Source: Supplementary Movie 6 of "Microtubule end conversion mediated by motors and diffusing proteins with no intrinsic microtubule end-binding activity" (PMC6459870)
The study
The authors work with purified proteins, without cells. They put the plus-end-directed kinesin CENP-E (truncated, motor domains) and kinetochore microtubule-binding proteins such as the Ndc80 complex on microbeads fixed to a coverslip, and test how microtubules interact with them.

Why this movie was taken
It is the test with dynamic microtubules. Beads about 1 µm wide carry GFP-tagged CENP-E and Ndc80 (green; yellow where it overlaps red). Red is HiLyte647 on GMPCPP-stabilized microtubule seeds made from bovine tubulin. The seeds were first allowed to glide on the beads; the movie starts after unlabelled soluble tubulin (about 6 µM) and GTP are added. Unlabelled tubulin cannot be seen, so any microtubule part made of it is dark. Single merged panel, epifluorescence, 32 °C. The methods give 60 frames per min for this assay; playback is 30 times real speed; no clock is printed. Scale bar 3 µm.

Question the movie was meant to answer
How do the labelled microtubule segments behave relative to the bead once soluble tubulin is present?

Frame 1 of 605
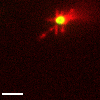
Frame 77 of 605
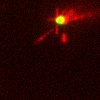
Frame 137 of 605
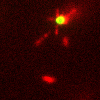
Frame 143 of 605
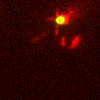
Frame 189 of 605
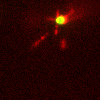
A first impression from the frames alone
The immobile close seed and the stub opposite it may be one microtubule lying along the bead's flank. Seen: the close seed and the upper stub fall on one nearly straight line that runs along one edge of the bead and not through its centre. The line spans roughly 3 µm, and neither half makes a clear net move for about 200 s. Inference: this could be a single seed bound side-on, with both ends projecting, while the two moving seeds each project from one side only. That geometry would explain why it neither glides nor separates: neither end need be held by the bead. It would also be puzzling, because CENP-E should glide a side-bound lattice. Ndc80 braking, crowding or inactive motors would then be needed. The notes treat the close seed as a separate radial seed and do not follow the upper stub.

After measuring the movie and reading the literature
Aligned stubs are probably two separate microtubules
Two red stubs on opposite sides of one bead look like a single microtubule lying along its edge, but over the next minutes the upper tip creeps in by nearly a micrometre while the lower tip hardly moves, so they are probably two separate microtubules.

What cannot be tested comes first: the stretch under the bead's glow is hidden, and there is no z-stack and no polarity mark. The verdict rests on one pair of stubs on one bead.

The alignment that the first reader saw is real. The line joining the stubs is tilted 1-3 degrees, runs about 0.4-0.5 um left of the bead centre and is 3.6-3.8 um long. The lower seed is nearly parked: its bright speckle stays within about half a pixel through frame 441.

The upper stub is not static. It drifts outward until about frame 132, steps inward by 0.30 um at frames 133-137 and then creeps inward at about 0.27 um/min (95% interval 0.24-0.30), against 0.025 um/min for the lower tip. Within the reader's window the motions nearly cancel. By frames 340-400 the span has fallen from 3.8 to 2.9 um. An intact rod cannot shorten; the moving neighbour's two ends, tracked similarly, keep equal speed and a constant length. Sideways swings agree: parts of one piece move together (r = 0.52, 0.69 and, in another seed, 0.88), sub-pieces across the bead do not (r = -0.02 and -0.09).

Some measurements go against me. At the 133-137 step the lower tip moves 0.08 um in the same direction, which I had missed at first, and step sizes of the two tips correlate weakly (r = 0.36). Whole-half sideways correlation is -0.20, under two null standard deviations, but with the sign of a pivoting rod. A lengthwise jitter test was uninformative because it also failed on the visible rigid seed. I therefore put two microtubules at about 0.8. Tilt out of focus is opposed by a stub that neither broadens nor dims up to frame 251, and loss of stabilised lattice by general knowledge; neither is fully excluded.

Why the upper tip moves is untested. A band emerging below the bead from about frame 249 hints at slow sliding, but a neighbour returns at nearly the same time. The speed is well below the roughly 2.3 um/min mean gliding on CENP-E plus Ndc80 beads.

The setting is ordinary. The source paper says beads often carry motionless microtubules and that about half of seeds move away, shows a two-sided microtubule on an Ndc80-only bead, and shows gliding side-bound microtubules whose ends shift together. Movie 7 offers one look-alike aligned pair, judged by eye, whose members later part. The one-microtubule idea is not supported, and nothing new remains.

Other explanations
R1. One intact rigid side-bound seed. For: alignment; the shared downward step at 133-137; weak negative sideways correlation. Against: unequal tip speeds and 0.9 um span loss. About 0.03 alone.
R2. One seed that slipped slightly and also lost labelled lattice from its upper tip. For: explains the shared step and the nearly fixed lower tip. Against: stabilised GMPCPP lattice shrinks very slowly (established knowledge), and the red tip first moved outward about 0.25 um while the lower tip did not move by that amount. About 0.08.
R3. One seed whose upper half tilts out of focus, or threshold artefact. For: one-plane epifluorescence; declining haze; inside bead glow after about frame 280. Against: stub width 1.18 px at frame 101 and 0.98 at 251; amplitude 95 at 101, 129 at 221, 103 at 251; thresholds 30/45/60 give 0.275/0.270/0.257 um/min; the trend holds before frame 280. Foreshortening without blur is not fully excluded. About 0.09.
R4. Within the two-microtubule reading: the upper seed glides slowly, braked by Ndc80, or is moved by growth and shrinkage of an unlabelled end. Undecided.

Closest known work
PMC6459870 (source, opened): same assay; already reports motionless bead-bound microtubules, two-sided side-bound ones on Ndc80-only beads, and Ndc80 slowing CENP-E gliding. Left over: only the description of this one aligned pair. PMC12407084 (passages opened): single Ndc80 complexes show direction-dependent sliding friction and it cites the source for slowing CENP-E; it could help explain a parked side-bound seed but does not study it. PMC5940359 (not opened, search listing only): multivalent NDC80 tracking of shortening ends. Nothing new remains as biology.

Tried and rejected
Lengthwise frame-to-frame coupling (r=0.04 in frames 1-208; 0.21 in 136-280, null SD 0.11): not used, because the visible rigid neighbour gives only 0.08. First-draft statement that the lower tip did not share the 133-137 step: withdrawn. Ordinary bootstrap of overlapping medians: replaced by block bootstrap on single frames. Front below the bead as proof of sliding: not accepted. Stage drift: excluded by bead centroid. Lower tip after about frame 410: not used, returning left-hand seed and threshold failures. Movie 2 two-sided microtubules as rod control: not used, several overlap.

